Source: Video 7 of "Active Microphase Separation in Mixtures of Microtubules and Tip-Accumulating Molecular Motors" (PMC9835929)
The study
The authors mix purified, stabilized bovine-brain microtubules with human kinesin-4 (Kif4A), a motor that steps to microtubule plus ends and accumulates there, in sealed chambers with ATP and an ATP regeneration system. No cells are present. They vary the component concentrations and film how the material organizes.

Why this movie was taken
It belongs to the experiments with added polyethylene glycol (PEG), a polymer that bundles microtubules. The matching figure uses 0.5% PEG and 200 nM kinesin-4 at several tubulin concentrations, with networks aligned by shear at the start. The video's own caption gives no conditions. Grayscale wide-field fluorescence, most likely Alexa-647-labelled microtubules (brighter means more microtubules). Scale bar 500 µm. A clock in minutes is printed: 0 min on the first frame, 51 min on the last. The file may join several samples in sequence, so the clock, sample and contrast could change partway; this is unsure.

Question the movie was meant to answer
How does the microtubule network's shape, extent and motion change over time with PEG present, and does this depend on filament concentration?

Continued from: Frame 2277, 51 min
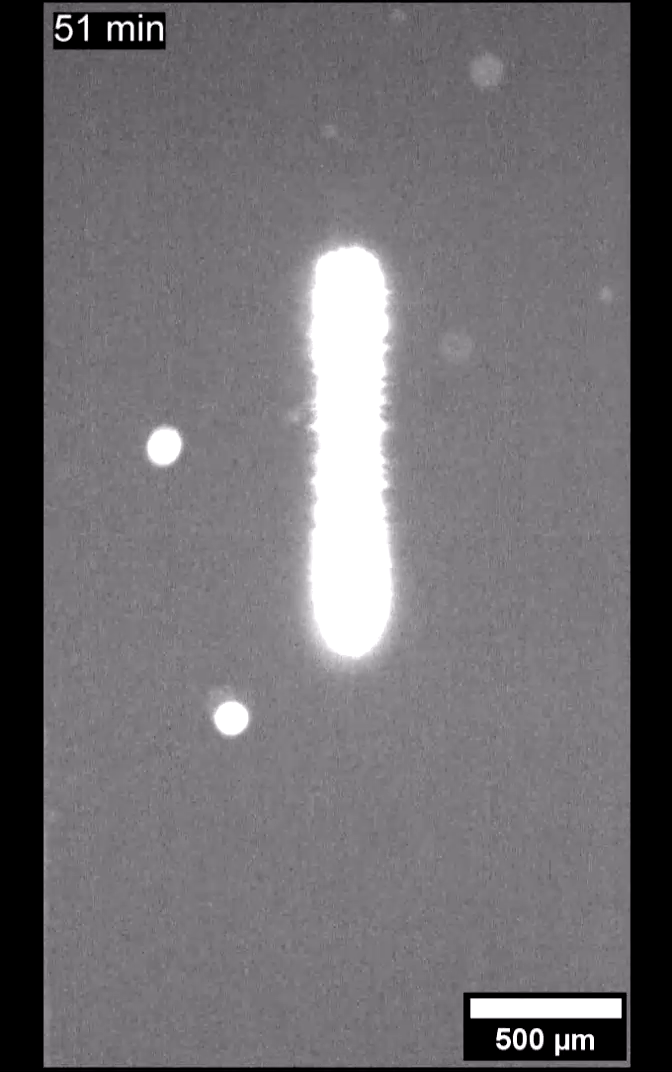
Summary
Kinesin-4 steps to microtubule plus ends and accumulates there. If it links filaments, it can slide antiparallel neighbours apart, lengthening bundles, or gather plus ends, pulling the network inward. PEG packs filaments side by side, probably promoting both by bringing them within motor reach. Filament polarity and motors are not visible, so these mechanisms are inferred.

The movie shows three samples of decreasing microtubule concentration. At 13 µM (0–215 min), the bundled network extends, buckles, splits and rejoins throughout, while its typical speed falls steadily from about 22 to 4–5 µm per minute. Star-like junctions form but mostly loosen, and both walls stay reached. At 10 µM (0–122 min), the aligned network buckles into bands about 0.14 mm apart, visible by 3 min, and becomes a bundle mesh by 24 min. Filaments slowly thin beside both walls, lasting asters form from about 55 min, and by 81 min the network has gathered into a linked band. At 4 µM (0–51 min), the network is already off the walls at the start and narrows at once without visible buckling. It becomes a 0.15 mm rod by 17 min, then shortens to 1.4 mm by 51 min.

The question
The movie answers the first part clearly and the second suggestively. With PEG present, the network can stay spread and keep remodelling ever more slowly (13 µM, 67 and 191 min), buckle and then contract into linked asters (10 µM, 8 and 98 min), or contract early into a compact rod (4 µM, 1 and 51 min). Fewer filaments go with earlier and more complete contraction across all three, so the outcome probably depends on concentration. If motors were held constant, motors per filament rise as filaments fall, so either could be responsible. Each condition is one chamber, initial order and filming time differ, and the movie does not print motor or PEG concentrations. The 13 µM network might still contract after 215 min. There is no PEG-free sample in this movie, so PEG's own contribution remains untested.

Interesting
1. The 10 µM network extends before it contracts. Sliding may sort filaments by polarity until plus ends cluster and sliding partners run out. The sequence is clear; the cause is a guess. In another movie of this study, with labelled kinesin-4, 0.3% PEG and 90 µM tubulin, arched bundles at 5 min later give way to motor-rich islands with filaments projecting from their sides, which fits such sorting. Polarity-marked microtubules and fluorescent kinesin-4 at 10 µM would show whether sorting precedes asters, and adding motors could shift the switch.

2. The 4 µM network contracts mostly sideways first and mainly end to end later, stretching slightly along the alignment in the first minute. Kinesin-1 networks bundled by PEG also contract sideways and extend weakly lengthwise, with little contraction when motors are absent [PMC8264947], so motors probably set this order; the later shortening may need plus-end clustering. I am confident of the order, but not the mechanism. Omitting ATP, motors or PEG, and starting unaligned, would separate these. In another movie of this study a similar rod comes to hold motors in its core and filaments projecting from its surface; confocal imaging could test whether the tufts here are the same, with plus ends inward.

3. Junctions at 13 µM mostly dissolve, whereas the 10 µM asters persist, and the 13 µM network slows about fivefold without contracting. Sliding and crowding may pull apart weak plus-end clusters, or the junctions may be only PEG-zipped crossings. The slowing could reflect motor wear, falling ATP or motors trapped at plus ends. The differences are clear; their causes are uncertain. Imaging motors at junctions, varying the motor-to-filament ratio, and adding fresh ATP or motors late would distinguish these.

